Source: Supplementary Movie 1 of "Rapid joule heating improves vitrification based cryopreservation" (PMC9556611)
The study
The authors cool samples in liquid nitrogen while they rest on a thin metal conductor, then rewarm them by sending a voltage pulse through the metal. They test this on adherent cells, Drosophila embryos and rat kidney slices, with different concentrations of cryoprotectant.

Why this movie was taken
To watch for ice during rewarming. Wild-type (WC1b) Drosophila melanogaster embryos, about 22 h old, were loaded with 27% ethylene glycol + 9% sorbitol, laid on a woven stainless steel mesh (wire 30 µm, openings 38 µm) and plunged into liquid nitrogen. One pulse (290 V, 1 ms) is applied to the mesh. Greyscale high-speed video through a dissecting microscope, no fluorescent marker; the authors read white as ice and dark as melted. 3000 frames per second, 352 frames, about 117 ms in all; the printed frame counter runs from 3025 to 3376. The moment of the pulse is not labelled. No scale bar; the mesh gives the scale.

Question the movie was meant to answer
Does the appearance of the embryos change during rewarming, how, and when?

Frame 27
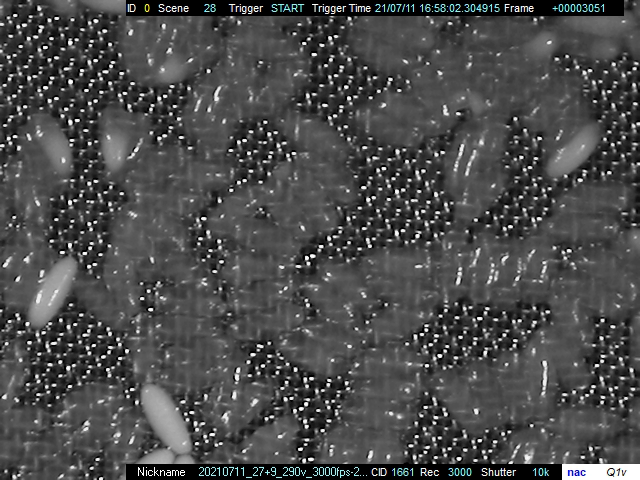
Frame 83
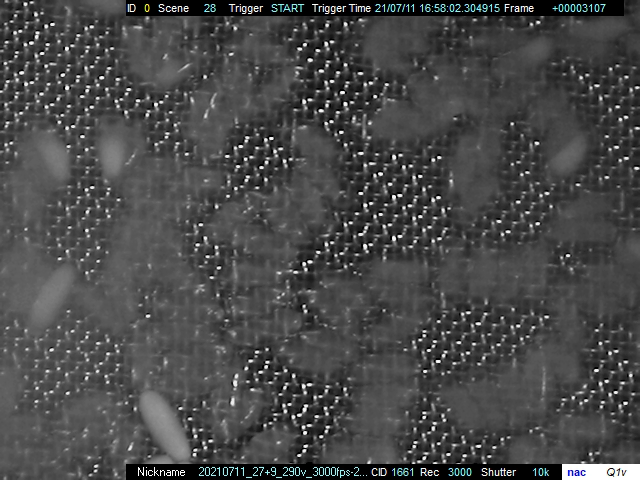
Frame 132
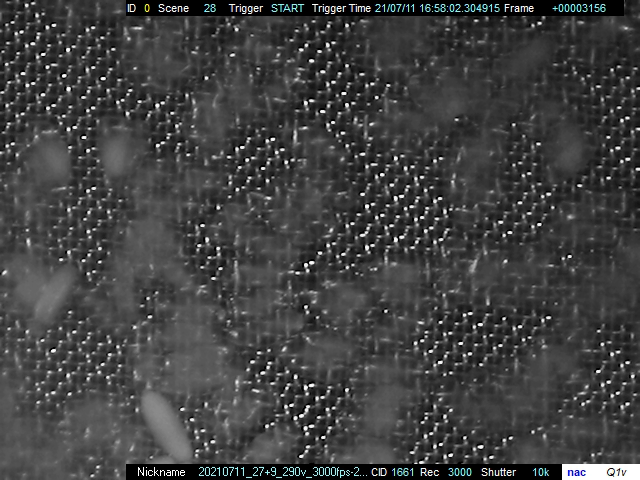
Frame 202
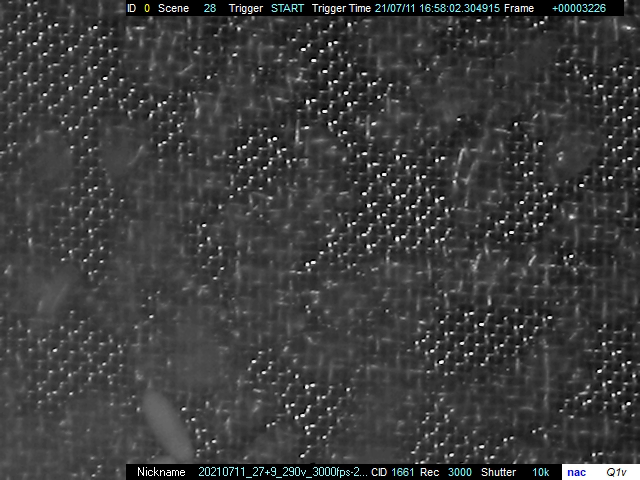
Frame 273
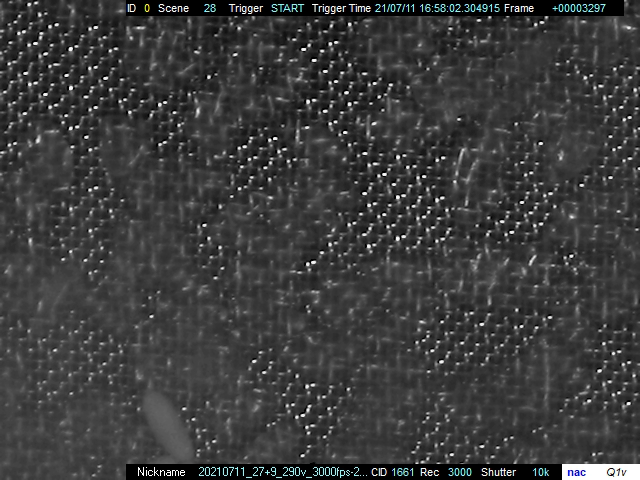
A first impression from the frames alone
A translucent patch whitens weakly and briefly during rewarming, then is the last to clear. Seen: before the jolt this tissue was translucent with a faint weave. By about frames 121-131 it is a smoother, paler rounded island in which the weave is largely hidden. It shrinks and fades over frames 141-221 and is gone by about 271. The nearby bare mesh is in focus for much of this time. Known: partly protected tissue can crystallise between the glass transition and melting if warming is too slow. Inferred: a small amount of ice may form and melt in the thickest, slowest-heated tissue even at this cryoprotectant dose. That would make this island the site closest to rewarming failure. The whitening is weak (about 15% in the notes), and a vapour veil on the left overlaps its start.

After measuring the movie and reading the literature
Brief ice whitening in one embryo clump
After the heating pulse, one clump of clear frozen fly embryos turns slightly milky and then clears later than the other clear tissue measured, which fits the brief ice formation and melting the authors already report.

Water held as a glass can crystallise on warming before it melts. The first reader suggested that this happens briefly in one clump of translucent fly embryos beside the lowest opaque embryo. The whitening and late clearing are there; the cause and the reason for the lateness are only partly tested.

What could not be shown comes first. Nothing here identifies ice directly. The higher-dose movies, where whitening should be absent, are not available. In this movie whitening is confined to the left half, where a vapour veil also lies: 13 of 40 tissue tiles there against 0 of 45 on the right, with 3 of 33 mesh tiles rising as well. The idea that the thickest tissue clears last held in Movie 1 (partial rho 0.39) and not in Movie 2 (0.08).

What is seen is local and clear. The pulse comes at about frame 35. The clump goes from 79 at frame 75 to 91 at frame 125 and back to 68 by frame 220, while bare mesh on both sides darkens during the rise and the nearer mesh stays level during the fall. The pale area shrinks inward. None of 81 other translucent tiles clears as late, under six definitions; half-clearing is at 48-54 ms against a median of 28 ms. Ranked pixel by pixel it is at the 96.5th percentile, and opaque embryos outlast it. The stated 15% gain over the pre-pulse level is contaminated by veil, and loss of the weave is not specific.

Movie 2, with less cryoprotectant, shows it more widely: 29 of 54 tissue tiles whiten and 0 of 28 mesh tiles do, and one clump is among the last to clear. With one movie per dose this is a trend, but the authors' five-experiment curves agree. Ice that forms or grows and then melts is the best reading, about 80%; frost on cold embryos is the main untested rival.

Why this clump is last is inferred. Stacking, leftover ice nuclei from cooling or uneven heating would all serve. Closeness to rewarming failure is untested, since no embryo's fate is known.

The paper reports the main event: haze and a little ice at this dose, lasting about 30 ms, plotted at four doses. It says nothing found here about which clump clears last. A later paper reports that clustering harms vitrification on cooling with the same cryoprotectant. What is left is a small spatial detail in one clump, with one similar clump in a second movie.

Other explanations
1. Vapour veil alone: about 7%. For: veil on the left; all 13 whitening tissue tiles are on the left; 3 of 33 left mesh tiles rise too. Against: mesh on both sides of the island darkens while it brightens; in Movie 2, 0 of 28 mesh tiles rise while 29 of 54 tissue tiles do.
2. Frost or fog on cold embryo tops: about 8%. For: could linger over the coldest spot and clear from the edges. Against: the dose trend (Movie 2; Fig. 4g). Not directly tested.
3. Defocus from mesh bounce: under 3%. Mesh focus recovers repeatedly while the island stays pale.
4. Ice from cooling that only melts late, with no growth: about 5%. For: authors call 27% partly vitrified. Against: the island was translucent and brightened after the pulse.
For why this clump is last (separate question): more ice nuclei left from cooling, about 30%; a field-wide heating gradient, about 15%. The gradient is real in Movie 1 (rho -0.41 with x, 0.59 with y) but does not explain rim-before-centre clearing.

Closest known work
Nearest: PMC9556611 (opened; source). Same movie, same transient whitening, same reading. Left over: where clearing is last, in one clump.
PMC10797434 (opened, passages): Drosophila embryos with the same 27% EG + 9% sorbitol on cryomesh; clustered embryos add thickness and thermal resistance and vitrify worse than a monolayer. Same proposed cause, for cooling rather than rewarming.
PMC11142364 (opened, passages): X-ray diffraction of bovine oocytes; ice appears on warming even when none is seen after cooling, typically for 40-80 ms. Same phenomenon, different cell, warming and readout.
Other hits were seen by title and opening only.

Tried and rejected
Whitening as a general feature of Movie 1: rejected, 13 of 85 tiles, none on the right; the median translucent tissue never rose above its pre-pulse level (78 to 77 or less). This differs in tone from 'most embryos turned hazy', but my masks and normalisation differ from Fig. 4g, so it is not a contradiction. Depth-in-clump rule: 0.39 in Movie 1, 0.08 in Movie 2. Faint pre-pulse weave as a marker of late clearing: island at 2nd percentile, Movie 2 clump at 25th; block-wise raw correlation 0.02 in Movie 1 and -0.11 in Movie 2, partial -0.33 and -0.12. Weave contrast as a specific sign: left bare mesh loses nearly as much. Gain over pre-pulse: inflated by veil. Vapour alone: not supported beside the island.

